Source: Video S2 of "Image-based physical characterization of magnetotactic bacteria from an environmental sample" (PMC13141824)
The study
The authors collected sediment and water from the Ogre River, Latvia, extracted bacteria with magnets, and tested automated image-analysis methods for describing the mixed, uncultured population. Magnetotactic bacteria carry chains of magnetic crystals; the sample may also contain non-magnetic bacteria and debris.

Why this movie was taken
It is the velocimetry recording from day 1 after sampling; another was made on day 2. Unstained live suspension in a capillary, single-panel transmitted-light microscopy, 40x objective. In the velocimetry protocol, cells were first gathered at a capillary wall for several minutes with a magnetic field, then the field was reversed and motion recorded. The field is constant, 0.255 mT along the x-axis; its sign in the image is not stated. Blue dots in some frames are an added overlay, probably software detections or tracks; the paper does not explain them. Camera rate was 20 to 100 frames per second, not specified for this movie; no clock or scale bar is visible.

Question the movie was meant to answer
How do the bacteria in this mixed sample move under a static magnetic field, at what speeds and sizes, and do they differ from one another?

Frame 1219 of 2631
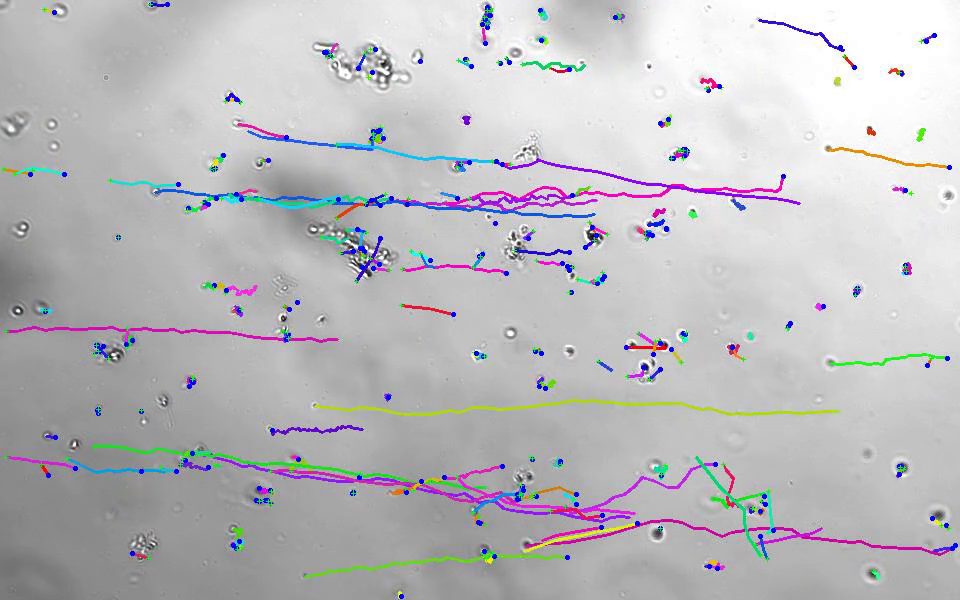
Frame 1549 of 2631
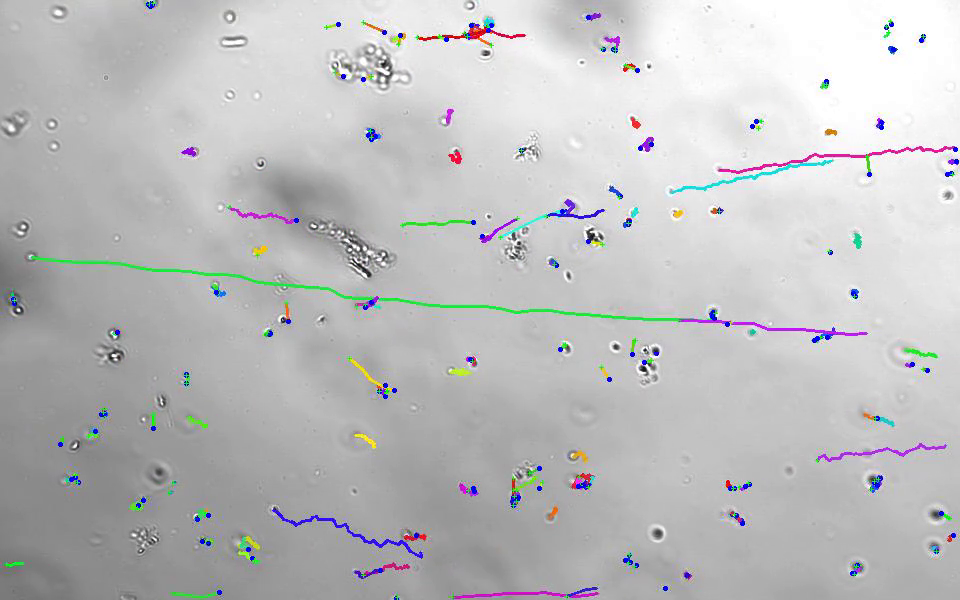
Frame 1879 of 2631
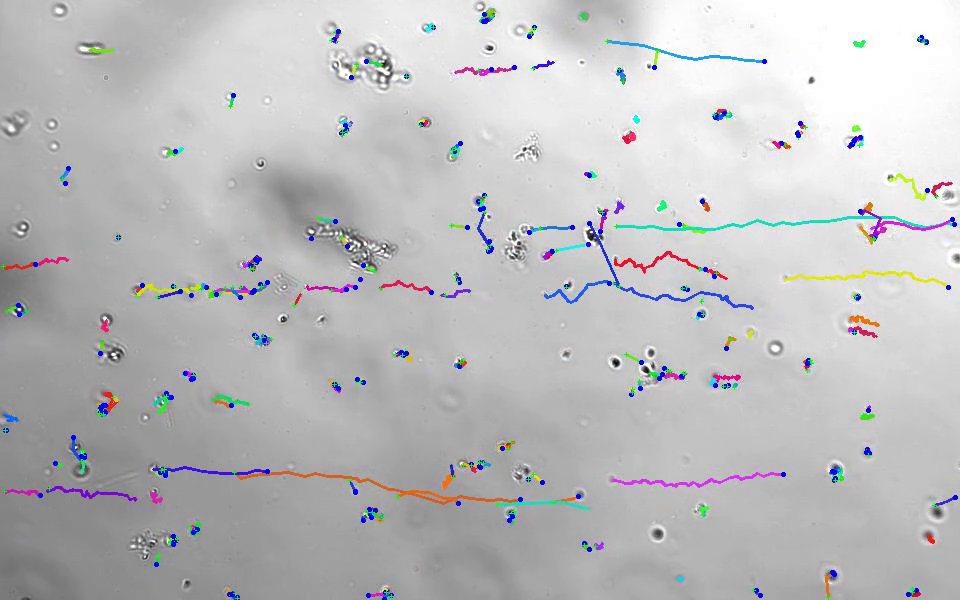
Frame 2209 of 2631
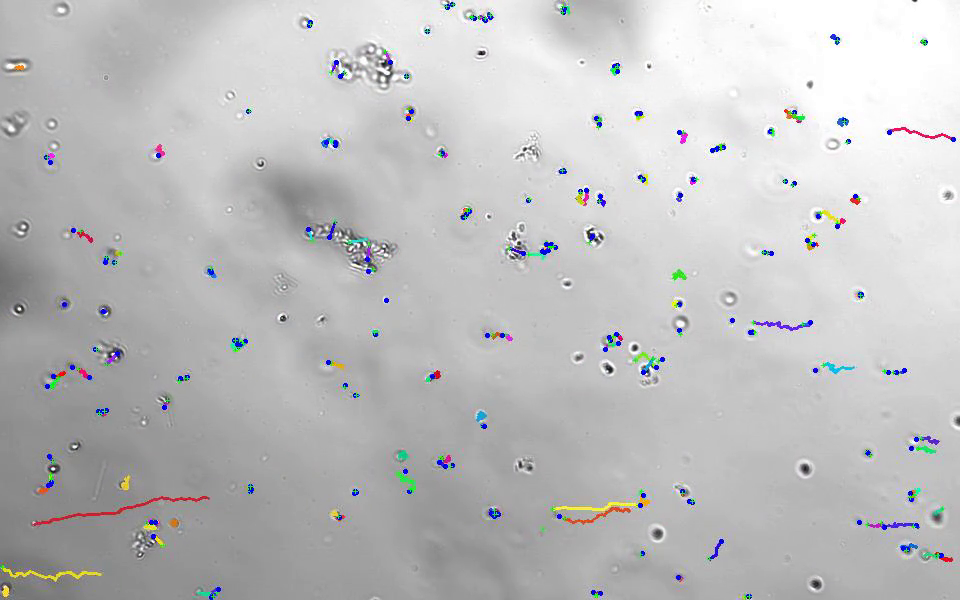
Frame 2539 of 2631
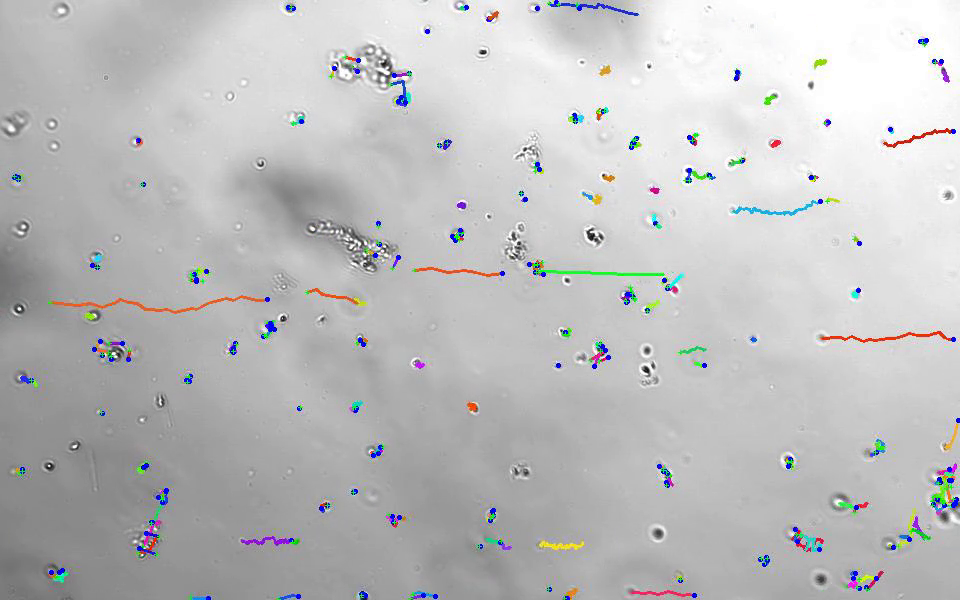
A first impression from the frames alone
Several unlike passive-looking bodies creep with the traffic, then slow over the same period. The notes leave open whether the creeping rod drifts, glides or swims. It is not alone: a dark round body and a thin filament also creep toward the exit, and a haloed body on the entry side appears to do so at about the rod's pace. The rod gains about 0.04% of the field width per frame and the dark round body about 0.025%. Both slow and nearly stop from about frame 2000 to 2250. The round body also goes from blurred to sharp as it stops, as if settling onto the glass. Inference: unlike bodies slowing together fits a weak, depth-dependent flow that dies away better than separate adhesion events. Any such drift should be subtracted from the slowest swimmers' speeds, though it is far too slow to explain the fast ones.

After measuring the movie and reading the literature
Weak background flow carries debris leftward all along
In the day-1 movie nearly all slowly travelling bodies (88 of 89 clear tracks) are carried left by what looks like a weak flow, at an angle to the swimmers' path and more slowly when they are in sharp focus, with no sign that the flow fades near frames 2000 to 2250.

The first reader saw a rod, a dark round body, a filament and a haloed body creeping with the swimmers, thought they slowed together, and suggested a dying, depth-dependent flow. The creep holds; the dying does not.

First, the limits. No beads, field-off run or focus calibration exist in these files. The test for settling that I could run went against it as a general rule: only 22 of 52 longer moving tracks slowed while growing sharper, and 23 of 55 or 15 of 51 under other linking guesses.

What is seen. Slow leftward bodies fill most kymograph lanes from first frame to last. Of 268 tracks, 88 go left and one right. My linker began with a leftward guess; neutral and rightward guesses still gave 92 to 2 and 75 to 2. Meanwhile 131 tracks stayed fixed, so the stage was still. Tracks are partly fragments of the same body.

The drift runs about 15 degrees off the x-axis, while swimmers' overlay lines lie within about 1 degree (52 and 66 tracks). This speaks against slow magnetic swimming as the common cause. Blurred tracks are faster than sharp ones (rho -0.57; -0.54 to -0.59), and three unlike bodies reach about 0.5-0.6 px/frame. A flow slower near the glass would do this, but blur may also reflect kind of object, and the weak within-track result leaves that open.

The shared slowing is not supported. Speed is unrelated to frame number, and tracks after frame 2000 are as fast as those before (p=0.95; 65 and 23 tracks). The rod stops abruptly and the round body gradually, both near 2000; the haloed body moves on. The filament nearly stops by about 1850, then pivots as if tethered. Adhesion may well explain such endings. The rod did not arise at the clump; it arrived from the right.

Neither of the other two movies shows net drift, so the flow probably belongs to this preparation. Its source is untested; leak, evaporation or warmth are ordinary candidates, and a tilted stage is not excluded.

The paper treats speeds under about 7 um/s as passive and did not filter velocimetry by field direction, but I found no mention of a directed drift. Its figures 1, 5, 6 and 7 do not show direction or time. The nearest paper opened already separates swimmers from drifting cells. What remains is a caution about the slowest speeds in one recording.

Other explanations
1. Flow dying away at f2000-2250: about 4%. For: rod and round body both stop near f2000. Against: later tracks as fast (p=0.95, 23 later tracks), haloed body moves on. A brief local change is not excluded.
2. Slow swimming or gliding along the field as the general cause: about 6%. For: same left sense as swimmers. Against: 47 of 52 fast drifters lie beyond the swimmers' 1-degree axis and 40 of 52 beyond 5 degrees; rod, round and haloed bodies have like top speeds. Single bodies could still swim.
3. Fluid dragged by the swimming crowd: about 6%. For: same sense. Against: drift persists after the crowd thins; offset direction; absent on day 2.
4. Sliding under gravity on a tilted stage: about 10%. For: gives one steady direction. Against: no link of speed to contrast, a poor size proxy. Not excluded.
5. Stage or registration drift: excluded by 131 fixed tracks.
6. Separate adhesion: about 40% that it explains individual final stops; rod's abrupt halt and pivoting filament fit. It does not explain the shared drift.
7. Speed-focus link from different kinds of object, or from stuck surface cells being sharp: about 30%; the weak within-track result favours this over settling.

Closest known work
Nearest: PMC9069135 (opened): B. subtilis microscopy with thermal drift and several drift planes; non-motile cells carried by bulk flow, swimmers told apart by direction and a classifier. Same principle; there heating drives it. PMC7419309 (opened): non-motile cells as flow tracers among magnetotactic bacteria; there dense, field-driven convection. PMC13141824 (source, opened): passive speeds acknowledged, no directed drift described. PMC7191716 (opened): tracking program, no match. PMC8511139 (abstract only): magnetotactic cells in imposed flow. Left as new: only that this one recording contains a steady, oblique drift.

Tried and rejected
My first reading, that each body slows in its own time as it nears the glass, is withdrawn as a general claim: within tracks slowing and sharpening rarely coincide (22 of 52), and only 6 of 12 decelerating candidates reached half speed, spread f900-2600. The leftward count could have come from the linker's guess; repeated with neutral and rightward guesses and it held. Shared slowing: not supported. Failed measures, not used: phase correlation on clumps (erratic from overlay); swimmer speed (a check sits at its search limit; a check finds almost no chains); a check returned nothing. By eye, kymograph swimmers move about 4-5 px/frame; if that is the paper's 27 um/s mode, the fastest drift is about 2-4 um/s, an estimate only.

